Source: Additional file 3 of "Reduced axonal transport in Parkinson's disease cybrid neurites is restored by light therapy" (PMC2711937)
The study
The authors use human cybrid cells, made by fusing platelets from Parkinson's disease patients or disease-free volunteers with SH-SY5Y neuroblastoma cells lacking mitochondrial DNA. The cells are differentiated into non-dividing, process-bearing neuronal cells. Mitochondria in the processes are filmed with or without exposure to 810 nm near-infrared laser light.

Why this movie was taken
It is the disease-free control line CNT68 (passage 24), differentiated with 6 nM staurosporine for 12 days, with no laser treatment mentioned in its caption. Companion movies show this line after laser light and a patient-derived line with and without it. A single greyscale panel shows one process; the bright signal is MitoTracker CMXRos (MTRed), which labels mitochondria. Live epifluorescence at 37°C. Standard recordings took one image every 3 s for 2 min, but this file has only 8 frames, so its exact interval and duration are uncertain. No clock or scale bar is visible in the frames supplied; the direction of the cell body is not stated.

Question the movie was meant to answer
Do labelled mitochondria in a control process change position during the recording, and if so which ones, how far and in what manner?

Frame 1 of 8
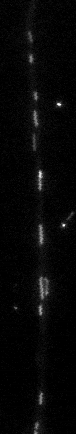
This neuron-like cybrid cell has spread its mitochondria along a thin process as roughly a dozen separate short rods, nearly all lying lengthwise. They are probably aligned by the microtubules, which are unlabelled here. The cell carries a disease-free donor's mitochondrial DNA in an SH-SY5Y nuclear background, and staurosporine has made it stop dividing and extend processes.

In neurons generally, kinesin-1, coupled through Miro and TRAK/Milton, carries mitochondria toward microtubule plus ends and dynein carries them back. Anchors such as syntaphilin, and local calcium or ADP, hold others where ATP and calcium buffering are needed. At any moment many are parked and a minority move in runs and pauses. The recording asks how this control process divides its mitochondria between those two states.

MTRed enters mitochondria according to membrane potential and then largely binds to protein thiols, so the labelled rods were polarized when loaded, but their brightness is not a live readout of potential. The spacing is uneven: two rods lie side by side, with a shorter one just beyond, while other stretches are empty, including the gap in the close-up. Such gaps leave room for a travelling mitochondrion to be recognised. The bright spots off the process are probably debris or parts of other cells. One frame cannot show which rods are moving, and outward and inward cannot yet be assigned.

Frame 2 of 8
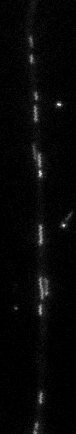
Two mitochondria have moved in opposite directions along the same stretch, while most of the others stayed parked. What looked like one bright rod in frame 1 is better read as a short bright mitochondrion touching a longer, dimmer one. The short one has barely moved, and the longer one now lies on its far side, having travelled nearly two of its own lengths away from the side-by-side pair. The faint rod beyond has come toward the pair by just over half its length, so the two movers now partly overlap, slightly offset across the process. They probably run on separate microtubules.

The next rod ahead of the longer mover has also shifted, by about a third of its length in the same direction, narrowing the gap to its short neighbour, which held still. It may be starting a slow run, though one small step could still be jitter.

Because parked mitochondria on both sides of these three held still, drift or stretching of the whole process cannot explain the movement. Opposite travel fits kinesin moving one and dynein the other, although mixed-polarity microtubules would let one motor do both. Simple passing explains the rearrangement without invoking fission. The end rod farthest from the pair has crept slightly toward its stationary neighbour.

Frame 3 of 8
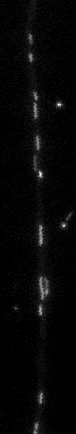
The two travelling mitochondria have kept their directions and passed each other completely. The brighter one has gone slightly more than another of its lengths away from the side-by-side pair, while the dimmer one, which is at least as long, has run on by about two thirds of its length toward the pair and now reaches the short bright mitochondrion, which stayed put. Their brightness and offset across the process make passing a better reading than both reversing. Continued travel in one direction supports motor-driven transport over random jostling, and the clean pass fits separate microtubule tracks. The brighter mover covered less ground than in the previous interval, perhaps because it slowed or paused, but the frame spacing is uncertain.

The rod ahead of it has crept the same way again, about half its length over two intervals, and nearly touches its short neighbour. That neighbour has not moved, so flexing of the process is a poor explanation, and the brighter mover is still too far behind to be pushing. Slow transport of this third mitochondrion is more likely. The two rods at the far end, by contrast, shifted only slightly, the end one partly reversing its earlier creep, as expected of wobble. The side-by-side pair and everything beyond it remain parked.

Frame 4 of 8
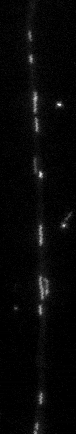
The brighter travelling mitochondrion is still under way, a third interval in the same direction: it has moved more than its own length and now sits just short of the next rod. This sustained run fits processive motor transport. Its oppositely directed partner has nearly stopped, advancing only slightly beside the short bright mitochondrion, which remains parked. It may have paused by detaching from its motors or by being anchored, so one stretch of process now holds both states.

The rod ahead of the runner has taken a third small step the same way, about a third of its length, and has now crept most of its length since frame 1. It has closed the gap to its short, parked neighbour, and the signal is brightest where they meet, as expected if they overlap; this does not establish fusion. The runner has not yet reached it, so pushing cannot explain these steps. It is probably being carried too, only more slowly.

The two rods farthest along moved slightly apart, so uniform drift or stretching cannot explain the larger shifts, and theirs is probably wobble. The side-by-side pair and everything beyond stayed put.

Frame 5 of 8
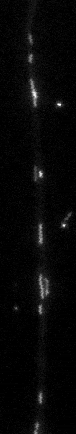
The travelling mitochondrion has caught up with the mitochondria ahead of it and now overlaps them, leaving the stretch behind it empty. The trailing end of the group lies nearly two runner lengths beyond where the runner's own trailing end was, so motor-driven transport has continued for a fourth interval. The merged group is shorter than the separate rods were and brightest in its middle, yet its total signal about equals the sum of the runner, the long rod and the short parked one. Labelled mitochondria lying over one another explain this; a rise in membrane potential or fusion need not be invoked.

The group also extends farther from the side-by-side pair than before. The long rod ahead has moved too, because the stretch that held its trailing end is now empty. Most simply, it has gone about one length past its short neighbour with the runner following, although the runner could have overtaken it in a larger jump; their individual identities are now uncertain.

The oppositely directed mitochondrion has resumed, moving about half its length to lie alongside the parked short bright one. Its near-stop was therefore probably a brief pause rather than lasting anchorage. The side-by-side pair and those beyond remain parked.

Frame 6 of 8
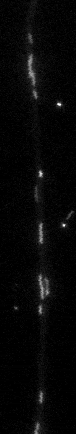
Two mitochondria have now passed the short parked one and moved on together. A short rod matching the parked mitochondrion in place, length and brightness is left alone where the group was brightest. Nothing is left behind it, so both the runner and the long rod that lay ahead of it must be in the elongated signal beyond. That signal has moved on by more than a rod length at its trailing end and now meets the next rod along. Its brightness fits two mitochondria plus that rod, so continued transport and overlap explain the picture without fusion and fission. Which of the two movers leads cannot be told since they overlapped. Their travelling close together might reflect a shared local signal or simply chance.

The oppositely directed, dimmer mitochondrion has passed the parked short bright one and advanced slightly more than its own length, clearly farther than in either of the last two intervals. This confirms that its slowing was temporary, and that a parked mitochondrion need not block the route. Its motors probably re-engaged on a track running alongside. The side-by-side pair and those beyond remain parked.

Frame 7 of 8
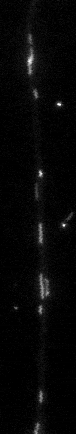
The two mitochondria travelling away from the side-by-side pair have both run on and now overlap the next rod along, so their transport has continued for another interval. The trailing end of the group has moved most of a rod length, opening a gap behind it, while the short rod they had passed stayed parked. The group is much brighter in its middle, where that next rod has been sitting, and its leading end now emerges beyond it, close to the end rod. Its total signal is about what this parked rod and two movers should give together. Overlap at a second parked site therefore explains the brightness better than a change in potential or lasting fusion. Which mover leads is still hidden, but their progress past two parked neighbours suggests these neighbours do not block the tracks.

The oppositely directed, dimmer mitochondrion has stopped again just past the short bright one, with only a wobble-sized shift. Its second halt, after a clear run, fits the runs and pauses of intermittent motor transport, though whether motors detached or a tether caught it is unknown. The side-by-side pair and those beyond remain parked.

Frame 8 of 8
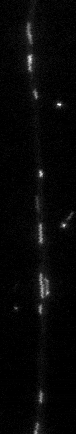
The two mitochondria travelling together have separated. The leading one has run on by more than its own length and now lies over the end rod farthest from the side-by-side pair, projecting beyond it; the end rod therefore looks about twice as long and much brighter. The trailing one has nearly stopped over the rod before it, which likewise looks longer and brighter than when alone. The extra signal at each site is about one mitochondrion's worth, so one mover at each is the simplest reading, with no need for growth, higher potential or fusion. Different progress over the same interval argues against one stretch or slide of the process carrying both, and fits motors working independently on each mitochondrion. Which was the original runner cannot be told.

The oppositely directed, dimmer mitochondrion has resumed, moving about three quarters of its length toward the side-by-side pair, so its second halt was also a pause rather than lasting anchorage.

The side-by-side pair and those beyond have stayed parked throughout. In this control process, then, three mitochondria clearly travel, two one way and one the other in runs and pauses, past a mostly stationary majority. Speed and outward or inward direction remain unknown.

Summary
This neuron-like cell, carrying a disease-free donor's mitochondrial DNA, keeps most mitochondria parked along its process and moves three, probably with kinesin and dynein on microtubules. Between frames 1 and 3, one mitochondrion left a short, parked one and passed a dimmer mitochondrion travelling the opposite way. Meanwhile the long rod ahead of the runner crept the same way, about a third of its length per interval, through frame 4. By frame 5 the runner had caught up, and in frame 6 both lay beyond a short parked rod. They overlapped the next parked rod in frame 7. In frame 8 one mover lay over the end rod, while the other had nearly stopped over the rod before it. The dimmer one alternated runs and near-stops, slipping past the parked short bright one by frame 6.

Total signal in the bunched groups stayed close to the sum of the separate rods, which supports passing and overlap rather than a change in potential; brightness alone cannot exclude brief fusion. The pair and everything beyond stayed parked, apart from shifts of a small fraction of a rod length. At the standard 3 s interval the file would span 21 s, but its actual timing is unconfirmed.

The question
Yes, some labelled mitochondria change position, while most do not. Frames 1–3 show two moving in opposite directions and passing. If no overtaking occurred, the runner is the trailing mover and covered about eight to nine of its own lengths, slowing almost to a stop by frame 8, and the long rod covered about five to six of its lengths. If the runner overtook, it covered about eleven lengths and the long rod three to four. The dimmer one covered nearly four lengths the other way in runs and pauses. The movie clearly answers whether and how mitochondria move, but only partly which and how far: overlap hides the two movers' identities from frame 5, and scale, interval and cell-body direction are missing. One process cannot represent the line.

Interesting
First, two mitochondria left in the same direction close together, and the leading one was already creeping in frame 2, well before the runner reached it, so it was not simply pushed. A shared local signal, such as a calcium change, might have released both, or the timing is chance. Their departure is fairly certain; the coupling is a guess. Their different progress between frames 7 and 8 argues against a permanent link. Faster imaging with photoactivated single mitochondria and a calcium indicator would test it.

Second, all clear movement lay on one side of the side-by-side pair. Anchoring or microtubule organisation may differ along the process, but so brief a sample could show this by chance. Longer recordings, followed by staining the same process for tubulin and syntaphilin, would help.

Third, the side-by-side pair keeps its arrangement, and its two arms come close at their ends in some frames. It could be two tethered mitochondria or one looped mitochondrion; ring-shaped mitochondria are described in other cells, such as osteoblasts (PMC11371665). Confidence is low at this resolution. Super-resolution or correlative electron microscopy, or photoactivating one arm to see whether matrix label spreads, would distinguish them.

